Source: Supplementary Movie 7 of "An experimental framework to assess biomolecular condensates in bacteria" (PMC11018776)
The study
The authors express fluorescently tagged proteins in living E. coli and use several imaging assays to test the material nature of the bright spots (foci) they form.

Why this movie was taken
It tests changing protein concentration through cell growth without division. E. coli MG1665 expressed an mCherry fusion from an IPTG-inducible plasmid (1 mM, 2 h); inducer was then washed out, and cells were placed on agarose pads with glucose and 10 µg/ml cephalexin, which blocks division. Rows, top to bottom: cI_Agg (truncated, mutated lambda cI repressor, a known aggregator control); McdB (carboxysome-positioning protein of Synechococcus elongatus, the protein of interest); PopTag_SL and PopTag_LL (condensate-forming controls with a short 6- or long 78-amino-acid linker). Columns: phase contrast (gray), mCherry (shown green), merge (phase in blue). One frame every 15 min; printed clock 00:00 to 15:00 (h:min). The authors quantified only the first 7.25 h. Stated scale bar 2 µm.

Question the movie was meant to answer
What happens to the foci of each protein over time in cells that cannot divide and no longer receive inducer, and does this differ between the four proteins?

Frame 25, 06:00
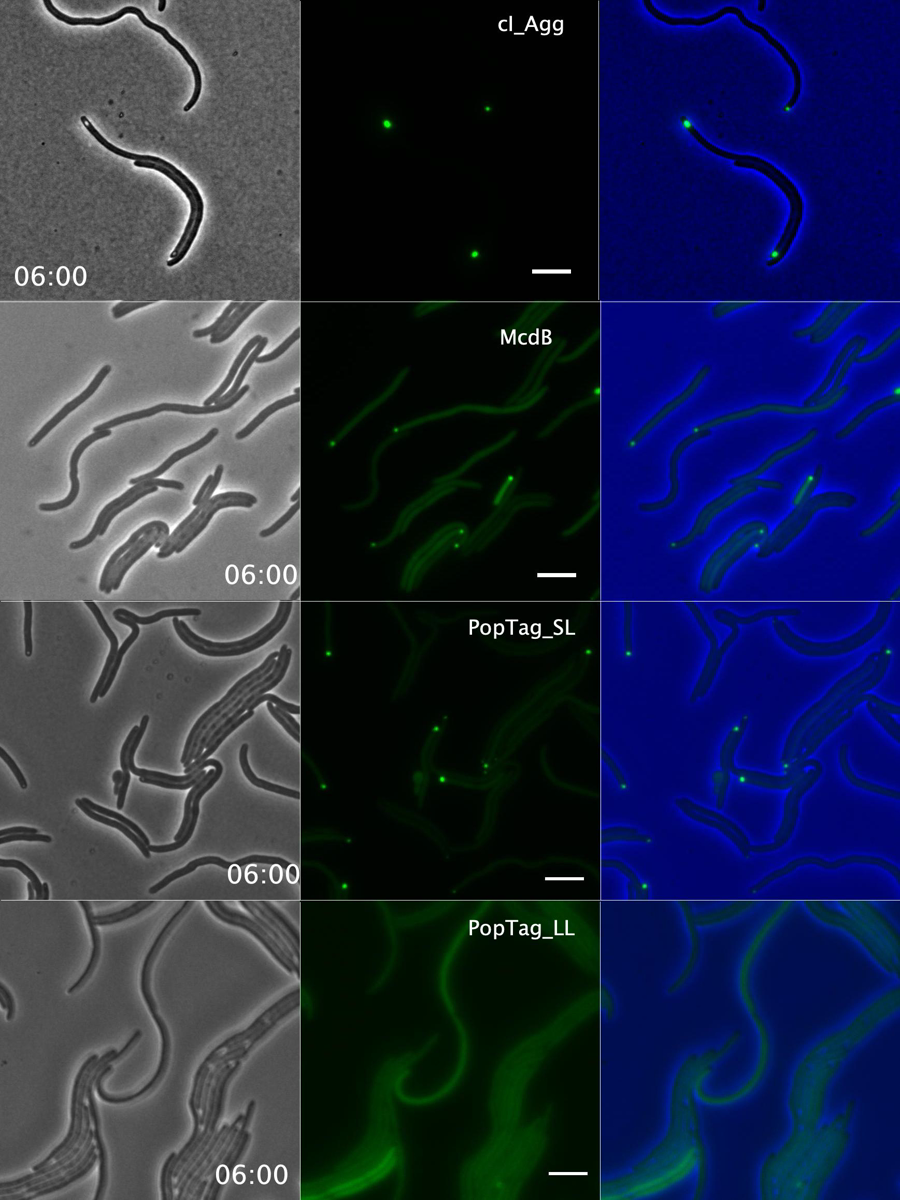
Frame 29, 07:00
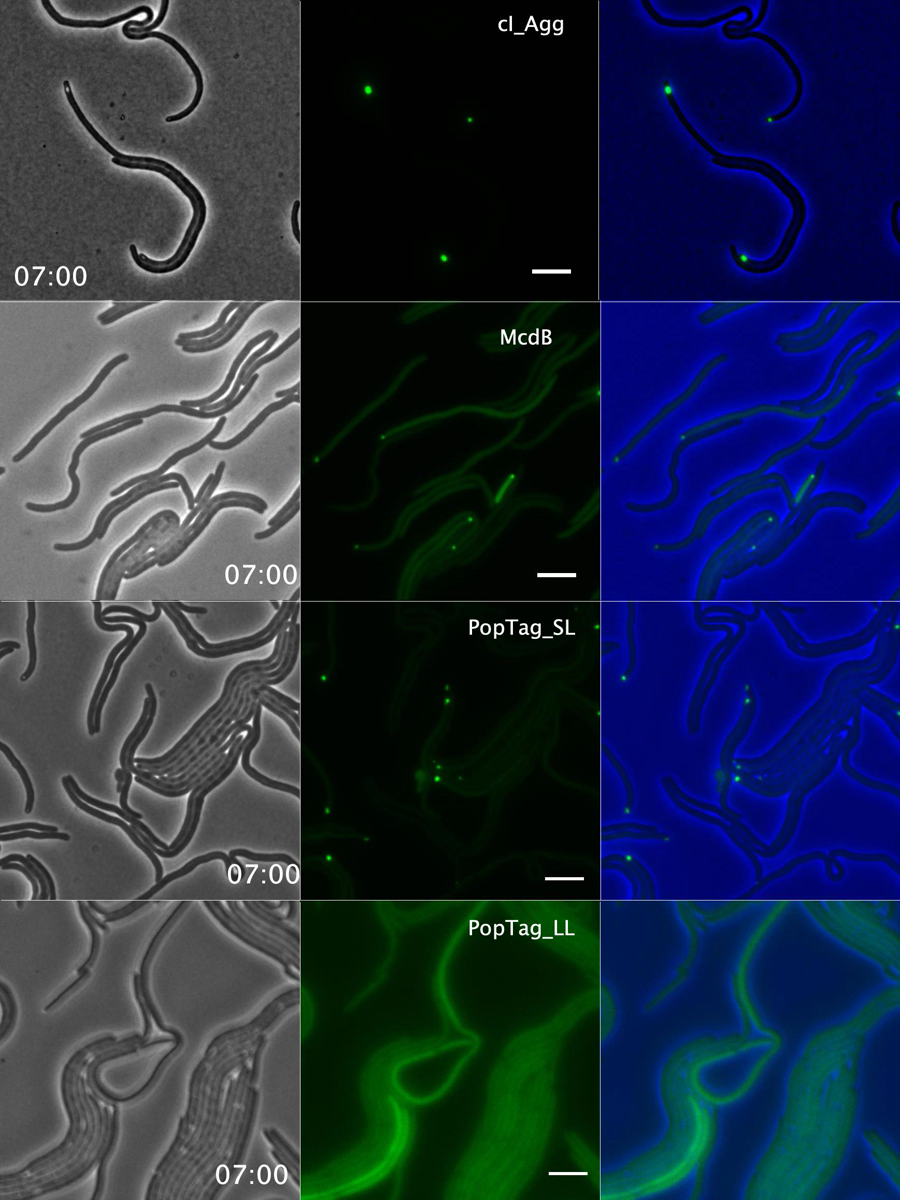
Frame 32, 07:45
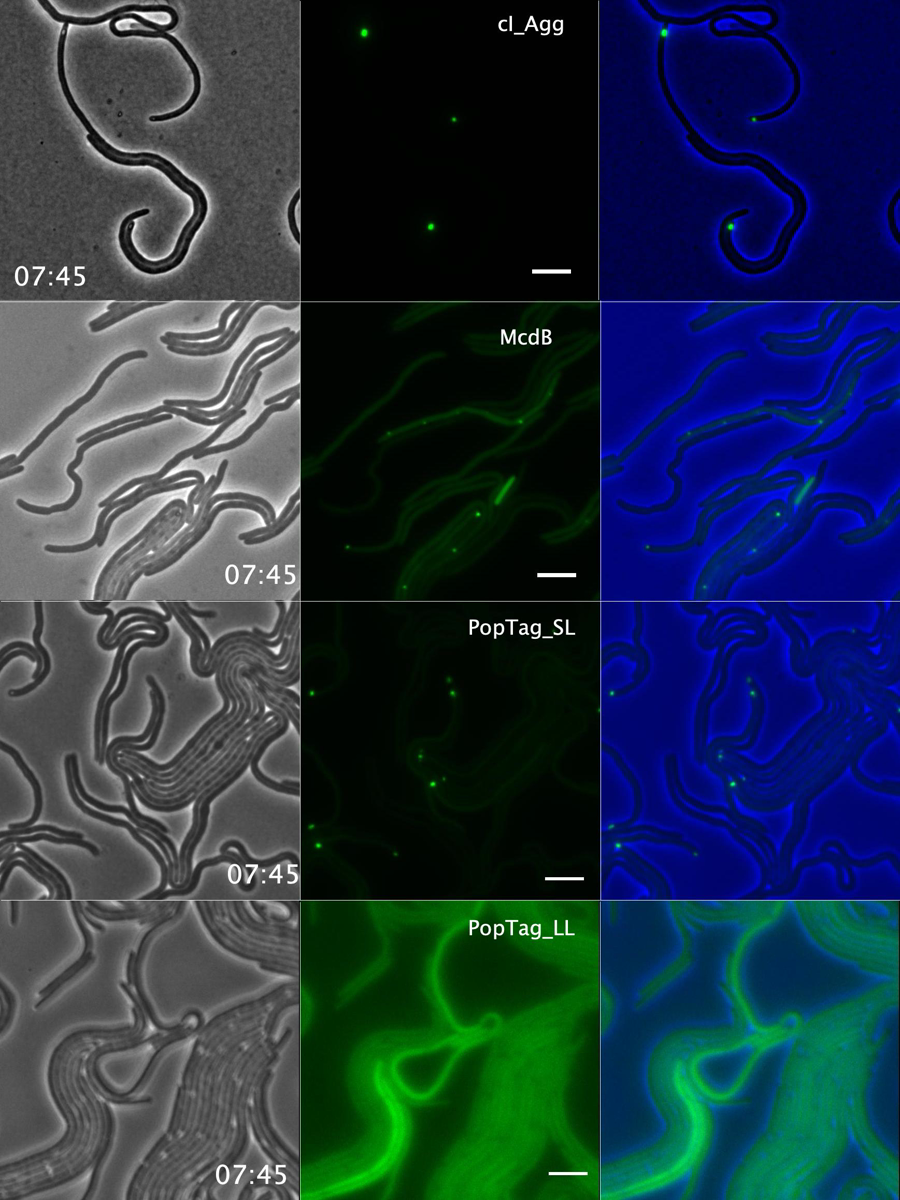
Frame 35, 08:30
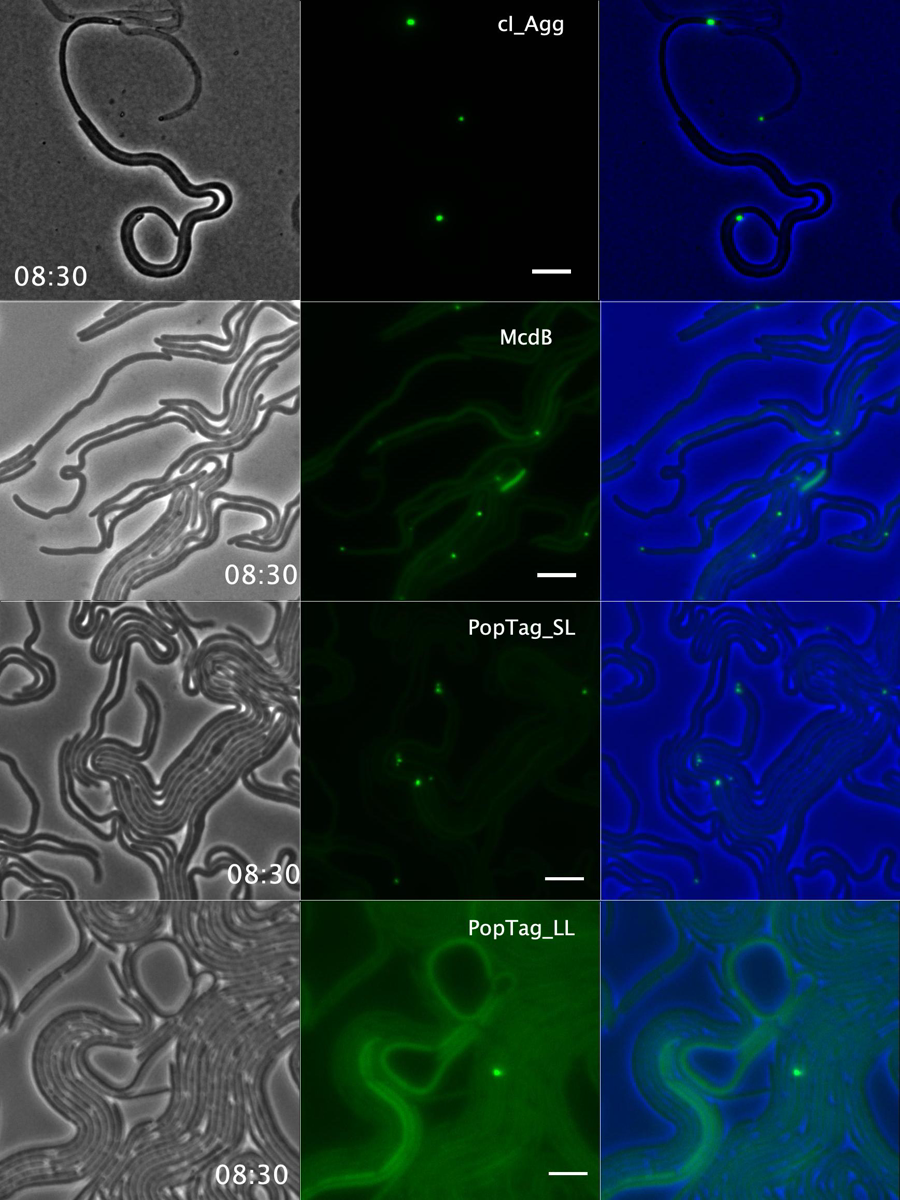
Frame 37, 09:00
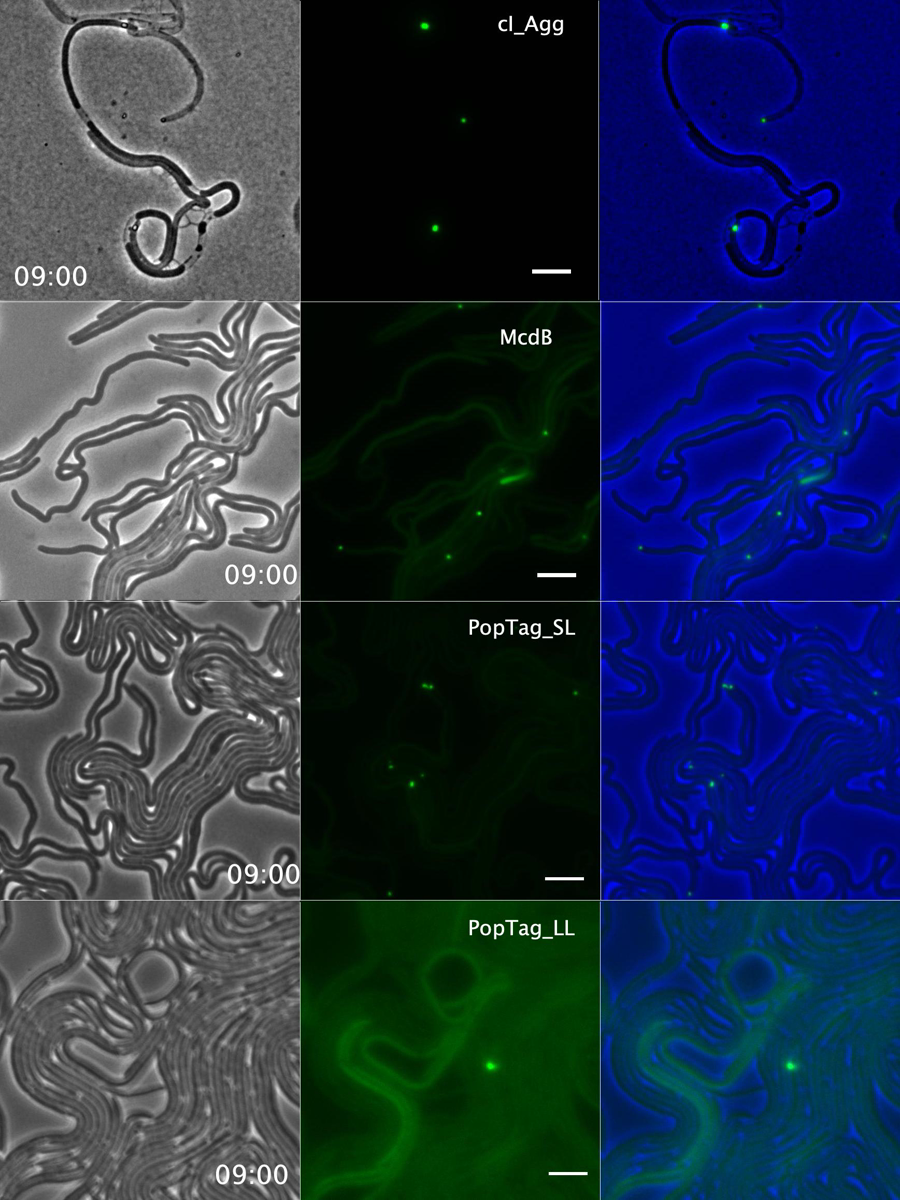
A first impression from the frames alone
A McdB focus drains into the cytoplasm of a cell that barely grows. Seen: while neighbours elongate several-fold, this cell hardly lengthens, keeps a bright cytoplasm, loses its distinct polar focus between about 06:00 and 07:30, and its cytoplasm becomes slightly brighter. Inference: protein moved from the dense to the dilute phase without dilution, so saturation concentration may have risen with cell state (pH, ATP, ionic strength or loss of crowding in a dormant or injured cell). This is a natural control that separates solubility from dilution.

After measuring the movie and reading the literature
Protein spot dissolves in a non-growing bacterium
In one E. coli cell that had almost stopped growing, a bright spot of the protein McdB lasted more than five hours and then, over about two hours, spread into the rest of the cell without the cell getting longer or losing much of its total signal.

This is one event in one cell, and its cause is untested: the movie cannot show whether the red signal is still full-length McdB, and has no reporter of pH, ATP, ions or viability. I made no census of non-growing cells, and none that matched was found in four other movies.

What is seen is sound. The cell lies beside a growing sister. It gains about 10% in length in the first two hours and then stays at 33-34 pixels while neighbours elongate several-fold. Its polar focus persists until 05:30, declines from 05:45 and is gone by about 07:15, so the first reader was right apart from a slightly early start.

The protein appears to have moved into the cytoplasm. The focus held about a fifth of the cell's signal, so even spreading should brighten the cytoplasm by about a quarter; relative to the cell's own total, the far half rose about 25% by 07:30 (by hand). The polar third's share fell from 0.36 to 0.27. Total signal dipped by under 10% and recovered, and an isolated growing cell dipped at the same time. Their ratio wandered between 0.53 and 0.57, so conservation holds to about 7%.

Some measurements fit less well. Normalised to that control cell, cytoplasm rose 8% or 17% by 07:00, depending on the measure, against about 18% expected; by 08:00 the within-cell ratio overshot to 37% as neighbours crowded in. The control reaches the frame edge at 07:15. Cytoplasm read 107 in the first frame, with the focus present. Another filament's focus drops out for two frames, so loss of a dim spot alone proves little. Flat length still excludes dilution here.

Why it happened is open. McdB may have become more soluble: purified condensates dissolve at higher pH and salt. Cleavage to free mCherry, chaperone action, or contact with a filament tip at about 06:30 (after the decline began) would look similar. The reader's 'natural control' is better called a single example.

The source paper shows this field in Fig. 4d, with the cell's focus present at 6 h and absent at 9 h, without comment. Methods exclude non-growing cells. McdB also dissolves on warming, so dissolution without dilution is not new in principle. Native EI clusters disperse from poles at random, though they are commoner in non-growing cells. What remains new is one measured example.

The excluded non-growing cells in the authors' raw data would show whether it is common; a blot or two-colour fusion in deliberately arrested cells would separate solubility from cleavage.

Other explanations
1. Proteolytic cleavage frees soluble mCherry. For: constant red signal, emptied focus, arrested cell. Against: no evidence in the movie; needs a blot or second tag. About 22%.
2. Chaperone disaggregation or other active dismantling. For: plausible in E. coli. Against: untested, needs energy in a stalled cell. About 14%.
3. Contact or squeezing: a filament tip arrives at about f27, when decline is steepest. Against: decline begins at f24. About 10%.
4. Focal drift or cell tilt. For: cell A brightness varies by about 10% over f24-f29; another focus drops out at f30-f31; late gradients in this cell. Against: seven-frame decline with matched far-half rise, near-constant total, other foci visible. About 8%.
5. Display scaling, unknown gamma or neighbour light. For: local background rises 23 to 41 over f26-f35, and the f33 overshoot. Against: within-cell shares do not depend on linear gain, little saturation. About 5%.
6. Dilution by growth: excluded for this cell by flat length. About 1%.

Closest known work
Nearest opened: PMC11018776 (source; passages and figures): same field; McdB foci dissolve with dilution and with warming; non-growing cells excluded from the elongation count. 
PMC5776091 (opened, passages): native EI clusters at E. coli poles disperse and re-form at random times from existing molecules; but clusters are more frequent in non-growing cells and disperse on leaving quiescence, the opposite link to growth.
PMC10554743 (opened, passages): McdB condensates dissolve at higher pH and KCl in vitro; charge of the disordered region tunes solubility in E. coli; no arrested cells.
PMC8858994 (search abstract only): polar phase-bright foci dissolve in E. coli with delayed regrowth. PMC8849385 (abstract only): ATP depletion promotes bacterial condensates, the opposite sign to a simple energy-loss account.
Left as new: one measured example of an McdB focus emptying in a cell of constant length with no applied shift.

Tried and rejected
A check merged the cell with its sister before about f17, so its early values were dropped; a check locked on the wrong pixel and was dropped; a check is the corrected track. The raw cytoplasm rise (89 to 112, f26-f30) was not taken at face value because cell A brightens by about 10% over f26-f29. An earlier statement of a 23-27% rise used a ridge without background removal; with local background removed it is about 25% at f31 and 37% at f33. Neighbours that keep foci at a dimmer cytoplasm (local medians 13-40 at f31) were not used as proof of a raised saturation level, since their foci may be gelled or aged. Movie 6 brightening after focus loss was not used: display scaling is unknown and cells divide. A field-wide dissolving condition does not fit: new foci appear in other filaments at about f31-f34.

